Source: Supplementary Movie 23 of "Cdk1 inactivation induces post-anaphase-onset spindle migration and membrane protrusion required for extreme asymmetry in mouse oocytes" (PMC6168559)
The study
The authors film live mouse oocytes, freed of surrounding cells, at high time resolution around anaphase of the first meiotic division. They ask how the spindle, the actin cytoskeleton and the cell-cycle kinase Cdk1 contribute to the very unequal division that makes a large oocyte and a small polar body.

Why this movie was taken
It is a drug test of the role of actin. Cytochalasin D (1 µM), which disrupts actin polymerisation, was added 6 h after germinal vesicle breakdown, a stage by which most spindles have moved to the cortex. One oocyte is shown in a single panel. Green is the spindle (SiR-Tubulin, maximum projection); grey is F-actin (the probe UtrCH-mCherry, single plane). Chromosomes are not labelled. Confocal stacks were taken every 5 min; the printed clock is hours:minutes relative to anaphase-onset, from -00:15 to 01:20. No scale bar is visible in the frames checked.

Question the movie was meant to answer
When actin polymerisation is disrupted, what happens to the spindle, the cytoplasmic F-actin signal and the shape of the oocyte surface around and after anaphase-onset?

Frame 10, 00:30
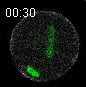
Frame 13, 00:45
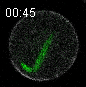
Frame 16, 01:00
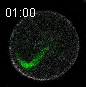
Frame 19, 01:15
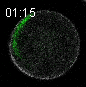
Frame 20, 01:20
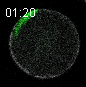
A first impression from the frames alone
The joined array leaves the polar-body site and runs about a quarter of the way around the cortex in 20 min. From 01:00 to 01:20 the bent array opens into a curved band under the membrane, its trailing end leaves the old site, and its mass ends on a neighbouring cortex. My notes estimate about 100 degrees of movement, while other cortical patterns turn only slightly. This directed travel is large for an oocyte under cytochalasin D and looks faster than typical actin-driven spindle migration. Dynein pulling on cortical microtubules, cytoplasmic flow, or growth in front with loss behind could explain it. It suggests that intact actin normally holds the spindle in place against a microtubule-based force.

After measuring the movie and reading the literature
Leftover division spindle runs along egg's edge
In one mouse egg treated with an actin-disrupting drug, the microtubule structure left after a failed division sent out a thin arm under the membrane and then shifted about 100 degrees around the cell in 20 minutes, while the cell surface seemed to turn only slightly.

Three limits come first. This is one oocyte in one movie; no other movie opened contains the drug; and the tests that would give the mechanism (photobleached marks, dynein inhibition, a flow tracer) cannot be run here.

Mouse oocytes are thought to move their meiotic spindle mainly with actin. This movie was made to show that after cytochalasin D the anaphase spindle neither pushes into the cortex nor makes a protrusion, and it does. Its last 20 minutes hold something else.

After anaphase without cytokinesis the microtubules separate into a cortical mass and a long inner rod, which rejoin as a bent array near the old division site. Between 01:00 and 01:20 the intensity median of that array moves from 229 to 129 degrees; a second measure gives 226 to 131. At an inferred 1.1 µm per pixel this is about 55 µm. The cortex turns about 7-12 degrees in the same direction, on a weak match over the full interval (r about 0.5). The observation is confirmed and is not mainly cell rotation.

It is not a rigid slide. At 01:05 a faint strand already lies under the membrane at 133-176 degrees while most of the array is at the old site. By 01:10 a continuous band spans 118-246 degrees. Then the rear pulls in, from 246 to 212 to 177 degrees, while the front creeps from 118 to 96. A leading bundle followed by reeling-in, or growth in front and loss behind, both fit; a bulk tubulin dye every five minutes cannot separate them.

Some measurements cut the other way. Array signal falls 40% from frame 14 to 19, so turnover is likely. The actin profile flattens in frame 20 and its peak shifts to 174 degrees, so some out-of-plane turning is possible in a maximum projection. Flow could not be measured.

The first reader's inference that actin normally holds the spindle against this force is untested. Movies 21 and 24 stop by 00:40. Movies 26 and 28 divide and form new spindles at about this time, so the event may belong to the change towards meiosis II. Movie 29 shows a late displacement without actin drug, but the cell seems to turn.

The paper's cytochalasin images stop at 00:10; its claim concerns anaphase and stands. I found no report of the later travel. In frog extract, asters still move in part by dynein after cytochalasin D. This is a genuine, unexplained single case of moderate interest.

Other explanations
1. Growth in front with loss behind, little bulk movement (about 40%, a version of the main reading). For: strand at 01:05 precedes the mass; signal not conserved from frame 14; fast tubulin turnover in spindles (established). Against: signal nearly steady from 01:10 to 01:20, so loss and gain would have to match.
2. Sliding or reeling-in by cortical motors such as dynein (about 20%, the other version). For: mass and rear follow the front strand and the array shortens. Against: no motor or mark evidence.
3. Bulk cytoplasmic flow (about 15%). For: an actin-poor cytoplasm is soft; the inner arm swings before the run. Against: front moves 10-12 degrees per frame while the rear moves about 35. Flow could not be measured: interior texture is noise.
4. Out-of-plane roll or 3D swing seen in projection (about 15%). For: maximum projection, 3.5 µm z-steps, flattened actin cap at frame 20, weak texture match (r 0.5). Against: far-arc texture matches frame to frame at r 0.63-0.68 with small shifts; the array lies along the equatorial rim at 01:10-01:20.
5. Whole-cell in-plane rotation as the main cause (under 5%). Measured 7-12 degrees against 100; the single-frame actin-peak jump at frame 20 is the contrary datum.
6. Segmentation, focus, bleaching or clock artefact (about 5%). The clock overlaps the array's front in frames 18-20, but grey text cancels in green minus red.
Context for 1 and 2: ordinary remodelling towards meiosis II in an oocyte that failed cytokinesis. Movies 26 and 28 form new spindles at about 01:20-01:50, so timing fits.

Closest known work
Nearest opened: PMC6168559 (source). Same oocyte; reports absence of post-anaphase migration into the cortex, not later travel along it. Its Movie 29 (opened) is the nearest image: Mos-depleted, chromosomes at the spindle ends, centroid moves about 20 px between 01:00 and 01:30 while the polar-body outline also shifts; no actin drug. Left as new: the roughly 100 degree cortical run of the rejoined array, front strand first, in a cytochalasin D oocyte.
PMC7759381 (passages opened): frog egg extract. Both dynein and actomyosin move asters; cytochalasin D alone only partly blocks aster movement, and speeds organelle transport about tenfold; authors note F-actin loss may lower drag and dynein anchorage. Same: post-anaphase microtubule arrays still move with F-actin fragmented. Differs: extract, centrosomal asters, no cell cortex.
PMC4383420 (passages opened): SMIFH2 in mouse oocytes impairs spindle migration and cytokinesis; no late cortical travel in passages read.
PMC8077531 (opened): no match to my search terms; abstract says F-actin moves the meiosis I spindle.
PMC8896832 (not opened, abstract): cortical dynein moves microtubules in Drosophila ovary.
PMC4725770 (not opened, abstract): mouse oocytes rely only on actin and a soft cortex to position the spindle.

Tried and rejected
Whole-cell rotation as main cause: 7-12 degrees measured, rejected. Rigid sliding: rejected because front and rear move at different times and the extent changes. Adaptive-threshold edges for frames 12-16 discarded because the inner arm contaminated the noise sector; fixed threshold used instead. Geodesic path lengths are rough, and not monotonic before 01:05 (57, 54, 52, 60, 64 px). Circle fit to Movie 29 failed (radius 22.8 to 30.7); its angles were discarded. Interior actin texture as a flow marker: noise. Nine paper searches were run; none returned a report of this travel, but the search covers only titles and abstracts of open papers.

